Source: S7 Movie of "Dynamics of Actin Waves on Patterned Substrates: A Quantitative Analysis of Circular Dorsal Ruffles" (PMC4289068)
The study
The authors film circular dorsal ruffles (CDRs), actin-based ruffles on the upper surface of cells, on live mouse fibroblasts, both on cells of natural, irregular shape and on cells forced into disks by printed fibronectin patches. They compare the dynamics with theoretical models of actin waves.

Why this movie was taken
It belongs to the long-term recordings of CDR behaviour on naturally shaped cells. These recordings used NIH 3T3 X2 fibroblasts, a modified line in which more cells form CDRs; the line is not named for this movie specifically. Cells are on glass in serum-containing medium at 37°C, without added growth factor. Single panel, greyscale, apparently phase contrast with no fluorescent marker; in phase contrast, CDRs appear as dark bands where actin is concentrated. The printed clock runs from -32.4 to 53.2 min, about 12 s per distinct frame (calculated). Time zero is only the first frame of a figure, not a treatment. Scale bar 25 µm.

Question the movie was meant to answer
Do CDRs appear on this cell, and if so where do they arise, what shape do they take and how do they move and change over time?

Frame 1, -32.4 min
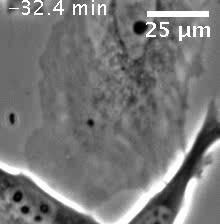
The central fibroblast has spread into a very thin sheet against the glass, the kind of cell in which circular dorsal ruffles (CDRs) can travel. A large, pale, tapering region holding one dense body is probably its nucleus and nucleolus. Granular cytoplasm, likely packed with vesicles and mitochondria, lies beside it, and beyond that a smooth, organelle-poor lamella tens of micrometres wide reaches the scalloped free edge. Two thicker neighbours, with strong phase halos, crowd its far end and may limit spreading there.

In work on other fibroblasts, CDRs form when Rac and PI3-kinase signalling drives Arp2/3-dependent actin branching beneath the dorsal membrane. The membrane is pushed up into a wall that propagates as older actin is disassembled behind it, and closing rings can take up fluid by macropinocytosis. With no growth factor added, any wave here would arise under serum conditions alone. The recording asks where waves start on a naturally shaped cell, and how boundaries and the nucleus guide them.

At this moment the dorsal actin looks quiescent: the lamella carries only faint streaks and folds, with no clear dark band or closed ring. One frame cannot show whether the edge is advancing or whether a weak ruffle is starting.

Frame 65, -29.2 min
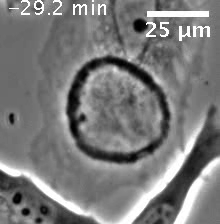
The fibroblast's dorsal actin has switched from quiet to a full circular dorsal ruffle (CDR) within about three minutes, without added growth factor. The ruffle begins near -31.8 min as a short dark streak in the organelle-rich cytoplasm beyond the nuclear tip, well away from any cell edge. It opens into a small loop, becomes a patchy ring about 25 µm across by -30.8 min, then closes into a continuous, nearly circular wall now about 41 µm wide.

Its front slows from very roughly 10 to 3 µm/min, although most of it has not reached the cell margins; only the nuclear side is near an obstacle. A simple excitable wave would tend to speed up as its curvature falls, so a shrinking supply of actin, activators or spare membrane is a plausible brake. The pale interior suggests actin disassembles behind the front. A dense granule is carried outward about 3 µm, then left inside, so the passing ruffle probably drags on nearby material.

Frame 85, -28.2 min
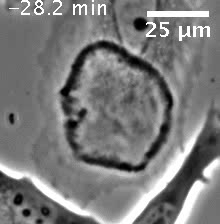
The circular dorsal ruffle is still expanding, but different arcs of the front now behave differently and the ring is losing its roundness. Beside the nucleus the wall advances about 6 µm in this minute, while directly at the nuclear tip it gains only 1-2 µm and bends inward. The thick nuclear region probably resists or slows the wave there. The far side gains about 3-4 µm, whereas the arc facing the elongated neighbour barely moves and straightens, leaving corners. The uneven speeds correct my earlier reading: a cell-wide shortage of actin or membrane cannot be the whole brake, so local conditions must matter.

On the side with the dense granule, the wall notches from about -28.5 min, then breaks into a ragged, fainter gap with a short dark fold reaching toward the granule. This break occurs several micrometres short of the free edge, so margin contact did not cause it. Local actin disassembly or snagging on the granule could have, but phase contrast cannot separate them.

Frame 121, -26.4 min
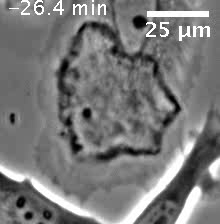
The circular dorsal ruffle passes from expansion into break-up and partial collapse, with different arcs doing opposite things. Facing the elongated neighbour, the wall breaks at about -27.9 min. A thinner fold re-forms several micrometres further in by -27.0 min, and the rest of the distal arc, facing the thick neighbours, snaps inward about 4-5 µm between -26.7 and -26.4 min. Meanwhile the lobe beside the nucleus still advances, gaining about 8 µm overall.

At the nuclear tip the wall first creeps a few micrometres forward, then fragments and falls back to outline the tip, supporting the nucleus as a barrier. The gap beside the granule sealed within about 0.3 min, so it was a transient defect rather than the start of the collapse.

The band is now thinner, with straight segments between sharp corners. Branched actin assembly is probably losing to disassembly, leaving membrane tension to pull weak stretches straight and inward. A reversing actin front could look similar: in a bistable reaction-diffusion model of these ruffles, contraction needs no contractile force (PMC5481797).

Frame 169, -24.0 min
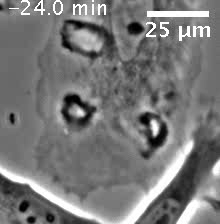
The circular dorsal ruffle fragments, and its surviving arcs reorganise into three small, separate rings instead of one closing ring. The wall facing the free edge, between the nucleus and the granule, caves in and breaks first, by about -25.6 min, leaving a dense actin-rich knot in the gap that fades by -25.2 min. The neighbour-facing and distal arcs meanwhile round up and stay continuous, so collapse remains local. Between -25.2 and -24.7 min most of the distal wall disappears. The arc beside the granule folds into a loop and contracts to about 14 µm; another closes near the elongated neighbour, and the nuclear-side hook closes last, by -24.0 min.

From -25.6 min the wall also crosses several micrometres over the nuclear tip before breaking up, so the nucleus is a hindrance, not the strict barrier I suggested.

Broken actin-wave ends can curl in excitable models, while membrane tension could instead fold them mechanically. The bright ring interiors may be fluid-filled cups heading for macropinocytosis, but phase halo also brightens them. A small phase-bright body, 1-2 µm across, lies just outside the granule-side wall from about -25 min and may be a first, small macropinosome.

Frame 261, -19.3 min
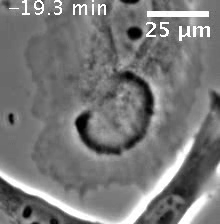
One remnant of the first circular dorsal ruffle seeds a second wave, so the collapse was not the end of activity. The granule-side ring is gone by -23.2 min, and the ring near the elongated neighbour tightens into a dense knot and fades by -22.5 min. Neither leaves an obvious large vesicle. The 1-2 µm phase-bright body beside the granule-side ring does outlast it, until about -22.3 min, so small-scale fluid uptake is possible but unproven. The nuclear-side ring instead reopens briefly, contracts, and folds into a crumpled ridge nearer the granular cytoplasm by -21.7 min.

From that ridge, actin assembly turns outward again. An open cup at -21.0 min grows into a C-shaped wall about 32 µm across, its leading arcs moving roughly 8-12 µm/min without clear slowing. The cortex has thus recovered enough to carry another wave within minutes. The wall stays open toward the area its parent ring just vacated, perhaps because the cortex there is still refractory; its free ends lie near the nuclear tip and at a thick, actin-rich knot.

Beside the nucleus, the free edge also advances about 5 µm, possibly using actin or membrane released by the collapse.

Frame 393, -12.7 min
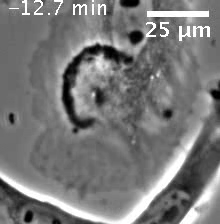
The wave turns round the nuclear tip: as the second ruffle collapses facing the elongated neighbour, its curled nuclear-side end opens into a third ruffle that sweeps across to the free edge. The second ruffle first expands at only about 5 µm/min to -18.3 min. By -17.2 min its wall buckles inward facing the elongated neighbour, while its free ends curl. It then flattens into straight, narrow folds by -16.0 min and fragments by -15.0 min, again suggesting that membrane tension outlasts actin assembly.

The end near the nuclear tip has by then curled into a loop. The loop's nucleus-facing arc advances from about -15.3 min, is joined by arcs growing from patches in the granular cytoplasm at -14.7 min, and spreads at about 5 µm/min. Its outer arc tightens into a small ring by -13.9 min, later a dense spot about 3 µm across. The C-shaped wall, now about 34 µm long, opens toward the second wave's territory. Since the first collapse, activity has thus gone right round the granular cytoplasm: distal lamella, neighbour side, nuclear tip, free edge. A curled free end that keeps entering recovered cortex would do this, although uneven cell thickness could also steer it.

The "actin-rich knot" I described was at least partly the dense granule, which separates as the wall's end curls away.

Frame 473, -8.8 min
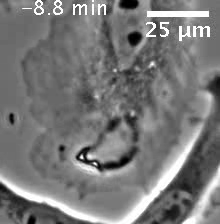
The third circular dorsal ruffle splits its fate: its nuclear-side half collapses while its other end turns into cortex the second wave had occupied. From -12.1 min the wall beside the nucleus becomes ragged, then buckles into narrow, looped folds and crumples into a short, dense ridge by -10.2 min. The ridge fades by -9.4 min without leaving an obvious vesicle.

Meanwhile the granule-side end hooks round and advances about 16 µm at a variable 3-8 µm/min, pushing the dense granule ahead and later leaving it outside. By -8.8 min it has become a nearly closed, elongated ring. This route into recently unexcitable territory fits a refractory cortex recovering within minutes, and a free end that curls resembles actin waves in excitable models. The ring's granule-side corner is already folding, which may signal failing actin support there.

The free edge beside the nucleus advances roughly 3 µm around the collapse, a second coincidence consistent with released actin or membrane feeding protrusion, though not proof.

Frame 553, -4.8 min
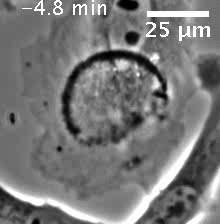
The third circular dorsal ruffle carries on round the granular cytoplasm and meets the nuclear tip again, about eight minutes after first crossing it: its granule-side end collapses while the opposite end becomes a vigorous front. The folding corner did fail, as suspected. By -7.5 min it crumples into a knot, tightens to a small ring at -6.7 min, then a dense spot that separates from the wall by -5.4 min and is fading at -4.8 min, again without an obvious large vesicle.

Meanwhile the nucleus-facing wall advances about 25 µm at roughly 5-8 µm/min, sweeping across the granular cytoplasm and over the nuclear tip as a thick, continuous band. This further weakens the idea of the nucleus as a barrier. Broken rear arcs join by -5.4 min into a nearly closed ring, now about 42 µm wide. The wall has moved in one sense throughout, from nuclear tip to free edge, distal lamella, neighbour side and back, without fully disappearing. That is what a rotating spiral wave would do, with cortex behind the front recovering before the front returns.

The arc facing the elongated neighbour is already retreating and fragmenting, a possible start of the next collapse.

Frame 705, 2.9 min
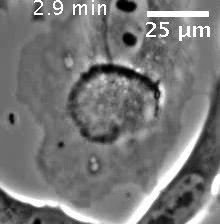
The wave completes another circuit: the third circular dorsal ruffle breaks down behind, while its leading end curls on the neighbour side and opens into a fourth ruffle, now about 37 µm wide. As suspected, the wall facing the elongated neighbour fails first, by -3.6 min. By -2.2 min the remaining elongated ring has pinched into a narrow loop beside the nucleus and a smaller distal loop, joined by a buckled wall.

The nuclear loop tightens into a dense knot at -1.0 min, replaced at the same site by a phase-bright, dark-rimmed body that persists to 2.9 min. A second such body follows another knot in the lamella. Both are probably macropinosomes, which appear as bright spots at the collapse site in other phase-contrast recordings of these ruffles (PMC5481797); without a fluid tracer this is unproven.

Meanwhile the distal wall, unbroken at its neighbour side, curls into a hook at 0.3 min, becomes a 20 µm cup by 1.5 min, then spreads at roughly 12 µm/min across the granular cytoplasm and more slowly toward the nuclear tip. It reaches the tip about eight minutes after the previous passage. The same path and direction as last time support a rotating wave whose curled end re-enters recovered cortex.

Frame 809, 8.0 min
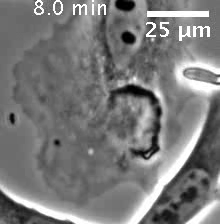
The fourth circular dorsal ruffle goes round as the third did: its free-edge side stalls and collapses, and the surviving distal ring rolls on toward the elongated neighbour and nucleus as a fifth ruffle. The arcs facing the free edge and the distal lamella advance at roughly 5 µm/min until 4.5 min. The free-edge arc then stalls about 15 µm short of the margin, so edge contact did not stop it. The nuclear-tip wall has broken by then, and both wall ends hook inward.

By 6.3 min the nuclear-side loop has crumpled into a dense knot, gone by 7.2 min, while the other end closes into an angular ring. Instead of shrinking away, this ring rebuilds a thick wall that moves toward the nuclear tip at about 6 µm/min and more slowly toward the elongated neighbour. It opens toward cortex just vacated, again fitting local refractoriness. The order of sites is unchanged, so this is probably another turn of one rotating wave rather than an independent start.

Of the two probable macropinosomes, one is no longer visible and the other is smaller and several micrometres further inward. That fits vesicle maturation, although focus or fusion could also explain it.

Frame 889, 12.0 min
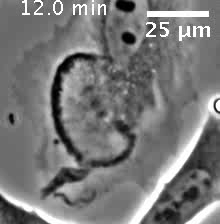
The circulating wave rounds the nuclear tip once more: the fifth circular dorsal ruffle dies on the side facing the elongated neighbour, while its end below the nuclear tip curls and opens toward the free edge as a sixth. By 9.3 min that free end has hooked inward. It closes into a ring roughly 13 µm wide by 10.1 min, as the neighbour-facing wall crumples into a dense spike. The ring's free-edge side then advances at roughly 15 µm/min, slowing to about 5 by 12.0 min, when it reaches the dense granule. Its opposite wall breaks up, leaving a C about 45 µm long that opens toward just-vacated cortex, with its lower end hooking inward again. This fits rapid recovery of excitability and local refractoriness, and the free end that hooks inward is where a rotating wave would next turn.

A separate dark body enters over the thick neighbours at about 10.1 min and crosses the distal lamella at over 10 µm/min, nearly meeting the wave. It starts outside this cell and turns as it travels with little change of form, so it is probably material drifting over the cell rather than a peripheral ruffle.

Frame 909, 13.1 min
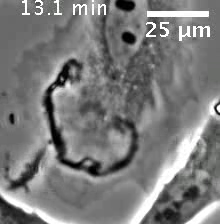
The sixth circular dorsal ruffle starts to fail from its nuclear-tip end while its other arcs still expand. Between 12.3 and 12.6 min that arc loses contact with the nuclear tip and hooks inward; by 13.1 min it has crumpled into looped folds. Branched actin is probably losing support there, leaving slack membrane to buckle. The free-edge wall slows to about 3 µm/min as it straightens, pushing the dense granule roughly 2-3 µm outward. The arc facing the thick neighbours also gains about 3 µm, but buckles around a small phase-bright loop that could be a closing cup. Failure begins at the nuclear tip, the part of the path this wave crossed first.

The drifting dark body overlaps a corner of the wall from about 12.3 min and moves on over the free edge at over 10 µm/min, extending past the cell onto bare glass by 13.1 min. The wall closes a small gap at that corner and is otherwise unaffected, so the overlap is not a meeting of two waves and tests nothing about wave collision.

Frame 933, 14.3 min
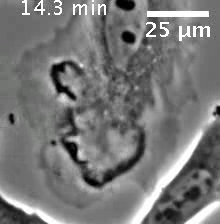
The sixth circular dorsal ruffle is now collapsing along its free-edge wall while its opposite side still expands, so failure has spread from the nuclear-tip end. The looped folds there kink inward by 13.4 min. By 13.8-14.0 min the wall beside the granule is notched and thinning; it then breaks, and its middle jumps inward about 5 µm by 14.3 min, leaving the granule outside. Lost branched-actin support with persistent membrane tension fits this abrupt retraction. The detached nuclear-side piece curls into a hook. Meanwhile the arcs toward the thick and elongated neighbours gain about 3-5 µm, and the small phase-bright loop disappears without leaving an obvious vesicle. Collapse thus follows the wave round in the direction it travels, free-edge side after nuclear tip, with the front still live ahead of it.

The drifting body leaves view intact at roughly 18 µm/min, and another crosses over the cell the same way at very roughly 100 µm/min, far faster than the actin waves here. Neither visibly redirects the wall.

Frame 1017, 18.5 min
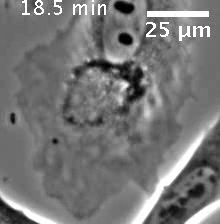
The sixth circular dorsal ruffle swings round to its neighbour and nuclear sides and dies back there, while actin assembly restarts inside the granular cytoplasm and opens a seventh wave toward the free edge. By 14.9 min the free-edge wall is breaking into knots and a new arc has appeared below the nuclear tip. By 15.6 min that arc bridges the nuclear-side hook and almost meets the surviving neighbour-facing wall, which it joins by 16.4 min.

At 16.4 min a dark spot appears behind this front, roughly 15 µm from the nearest wall. It lengthens into a short arc by 17.0 min, then becomes the leading side of a nearly closed ring, moving at roughly 6-8 µm/min toward the free edge. This probably local nucleation, like the first wave's, shows that curled wall ends are not the only seeds, although a faint leftover patch could be missed. Even so, the new front takes up the next site in the same order, nuclear tip then free edge, so the rotation continues although the wall itself is not one unbroken piece.

The neighbour-facing wall meanwhile snaps inward about 10 µm between 17.0 and 17.7 min and crumples beside the nuclear tip. The distal lamella edge advances about 4 µm.

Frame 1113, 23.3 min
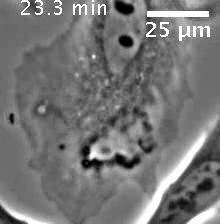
The seventh circular dorsal ruffle completes an expansion-and-collapse cycle, leaving a shrinking remnant in the distal lamella. Its open C reaches roughly 49 µm long by 20.0 min. The free-edge front slows from about 8 to 4 µm/min and stalls several micrometres short of the margin, so edge contact again does not stop it.

By 20.9 min the arc beside the nucleus fragments and the free-edge wall straightens around a sharp corner. At that corner a phase-bright, dark-rimmed body about 3 µm across is left outside the retreating wall by 21.6 min and persists, probably a macropinosome from a pinched fold, though uptake remains unproven. The wall crosses the dense granule outward and then recoils past it, leaving it about 3-4 µm further inward.

The distal front still creeps forward until 22.4 min, while a new rear arc nearly closes it into a ring. That front then snaps back about 8 µm and crumples into knots, consistent with actin support failing there later than at the free edge. No eighth wave is evident yet.

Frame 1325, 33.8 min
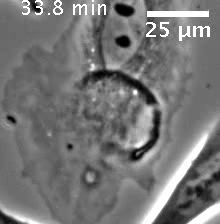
The dorsal cortex completes an eighth ruffle cycle and launches a ninth, as the wave goes on circulating round the granular cytoplasm. The distal remnant of the seventh wave does not die: its distal end withers while its neighbour-side end thickens, and by 24.9 min it is a ring about 27 µm wide moving toward the nucleus and elongated neighbour. It crosses the nuclear tip by 26.7 min. By 28.5 min the neighbour-facing wall is gone and a C roughly 48 µm long sweeps toward the free edge, slowing from about 8 to 2 µm/min and breaking several micrometres short of it.

The distal arc survives, and its end curls up the neighbour side from about 31.7 min. A new arc appears just nucleus-ward of that end by 32.1 min, and the two join by about 33.2 min into a C-shaped ninth wave that resembles the eighth about nine minutes earlier. Such repetition, with wall present throughout, is spiral-like re-entry into recovered cortex.

A new phase-bright, dark-rimmed body, a probable macropinosome, lies where the distal wall collapsed. The free edge also advances about 4-5 µm, again consistent with recycled actin or membrane.

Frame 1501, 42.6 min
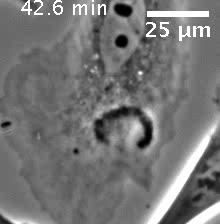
The dorsal cortex completes a ninth ruffle cycle and launches a tenth. Small 23-27 µm waves now face the nucleus about every nine minutes, near 24.9, 33.8 and 42.6 min. The ninth wave becomes a nearly closed ring roughly 47 µm wide by 35.3 min, crossing the nuclear tip. By 36.8 min it notches inward there and breaks facing the elongated neighbour. Its free-edge front slows from about 9 to 3 µm/min, then stalls several micrometres short of the margin, while the distal arc advances past the dense granule.

The nuclear-side wall crumples by 38.3 min, and the rest collapses into knots and a small ring by 39.6 min. This ring moves on through the distal lamella toward the elongated neighbour, shrinks to compact patches by 41.1 min, and reopens from them as the tenth cup. The wall never vanishes and its direction is unchanged, so the spiral still circulates, but it passes through a small, broken core that nearly fails. The regular interval may reflect transit plus refractory recovery.

The probable macropinosome disappears by 38.3 min as the wave nears it; shrinkage, fusion or reopening are possible.

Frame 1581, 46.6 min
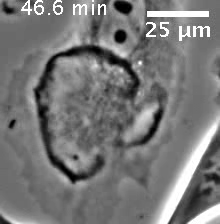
The tenth circular dorsal ruffle grows into a broad, open wave about 55 µm across, then starts to break beside the nucleus. A new rear arc appears between its ends at 43.9 min and nearly closes the ring by 44.5 min, but that side reopens by 45.3 min. The free-edge front slows from about 10 to 4 µm/min while still roughly 10 µm short of the margin, whereas the nucleus-facing wall keeps advancing at about 5-8 µm/min, flattening at the nuclear tip before crossing it by 45.9 min. Local braking again fits better than a cell-wide shortage of actin.

Between the nucleus and the elongated neighbour the wall kinks into a thick fold at 45.9 min, then splits by 46.6 min into a hooked end and a detached arc, probably where actin support failed first.

As the wave passes, a nucleolus and a bright granule shift about 2 and 4 µm ahead of it, and the dense granule is pushed roughly 3 µm outward, then left inside. The ruffle probably displaces deeper cell contents, not just the dorsal surface.

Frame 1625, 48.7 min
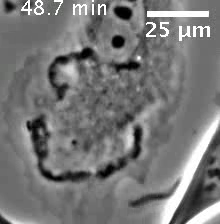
The tenth circular dorsal ruffle briefly completes itself, then breaks into several pieces. By 47.4 min its hooked end, detached arc and distal end have joined into a closed ring, so the split I took for the start of failure was temporary. Closure leaves no free end, which a rotating wave needs to keep turning. Collapse begins where the free-edge wall meets the nuclear side: it kinks inward by 47.4 min and folds into a small ring about 10 µm across by 48.4 min. That ring reopens as a cup by 48.7 min, so no uptake is evident.

The nuclear wall, having crossed the nuclear tip, snaps back about 8 µm between 48.0 and 48.4 min as the wall facing the elongated neighbour disappears. The nucleoli shift about 2 µm the same way and the dense granule recoils roughly 6 µm inward, mostly before the distal wall retreats. On the free-edge side, a small particle that lay on the glass until the lamella reached it is drawn about 7 µm inward from 47.4 min. An inward pull on surface and cytoplasm alike fits released tension, though no force is measured.

The free-edge wall still creeps outward at about 2 µm/min but is folding, while the distal wall straightens and retreats, consistent with local loss of actin support.

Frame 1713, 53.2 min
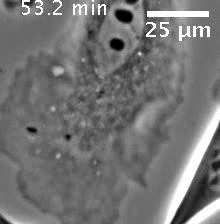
The tenth circular dorsal ruffle ends in full collapse, and for the first time since the waves began no visible dorsal wall remains to restart them. The nuclear-side cup contracts to a dense knot by 50.2 min, replaced there by a phase-bright body about 5 µm across that persists to 53.2 min. This ring therefore probably did take up fluid after reopening.

The free-edge, distal and rear walls fold into a flattened ring by 50.2 min, crumple, and shrink to a 5-6 µm knot by 51.7 min that is gone by 52.5 min. Small bright bodies remain along its path, strengthening the link between collapse and macropinocytosis, still without a tracer. A thread drifting over the cell, and the short rod that was on the glass before the lamella reached it, are foreign material, not actin remnants.

The nine-minute rhythm predicted a nucleus-facing wave near 51.5 min, and none appears. In the previous turn a compact remnant in the distal lamella moved on and reopened; this one fades where it is. Closing into a complete ring may have removed the free end that kept the wave rotating, but a delayed restart is possible, since the first and probably seventh waves arose without a visible remnant.

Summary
The fibroblast's thin dorsal cortex carries a self-sustaining actin wave that becomes a rotating spiral, without added growth factor. From quiescence at -32.4 min, a streak beyond the nuclear tip opened by -29.2 min into a ring about 41 µm wide, which broke into three pieces (-24.0 min). One piece reopened, and from about -16 to 42 min the wall moved round the granular cytoplasm in one direction: nuclear tip, free edge, distal lamella, neighbour side, nuclear tip. It made about seven turns, one every eight to nine minutes, and some wall was always visible. The ruffles counted as second to tenth are mostly successive turns of this wave.

Each front advanced at roughly 5-12 µm/min, sometimes faster at first, then slowed, buckled and retracted behind while another arc still advanced. The tenth closed into a ring (47.4 min), collapsed, and was gone by 52.5 min. Branched-actin assembly probably yields to disassembly and membrane tension, though phase contrast shows neither directly. Meanwhile the free edge beside the nucleus advanced roughly 10-15 µm.

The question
Yes: CDRs appear, and the movie answers clearly for this one cell and partly for mechanism. The first arose in granular cytoplasm beyond the nuclear tip (-31.8 min), away from margins. Most later fronts grew from curled wall ends or compact remnants of the previous turn; a spot at 16.4 min touched no visible wall, yet the rotation continued. Shapes ranged from near-circular rings (-29.2 min) to open C-shapes (-19.3 min), angular cups (8.0 min) and knotted walls (23.3 min). Free-edge fronts usually stalled several micrometres or more short of the margin, as in other recordings, where CDRs turn back about 5-10 µm from the edge (PMC5481797). The nuclear tip sometimes slowed waves but was crossed repeatedly. Actin, Rac, tension and cell thickness were not measured.

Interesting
1. A broken ring became a long-lived spiral, and activity stopped soon after the wall closed on itself. Single spirals are described as rare in CDRs (PMC5481797). I am confident of the rotation, less sure that a free end is what sustains it. Locally inhibiting Rac or Arp2/3 at the curled end, or cutting a closed ring, with an actin reporter, would test this.

2. Collapses differed in outcome. The first left only a 1-2 µm phase-bright body, whereas several from -1.0 min onward left larger ones, including one about 5 µm across at 50.2 min. They are probably macropinosomes; closure geometry or membrane state might decide how much fluid is taken up. In related work, disordered spiral waves closed poorly and made no macropinosomes (PMC5481797), so fluorescent dextran and a membrane marker would be informative here.

3. The free edge often advanced around or after nearby wall collapse (-19.3, -8.8 min). Dorsal and peripheral protrusions may share actin, membrane or Rac signalling. Confidence is low, because the edge also advances over the whole movie. Cross-correlating edge speed with wall area across many cells, then photoactivating labelled actin in a ruffle, would test this.

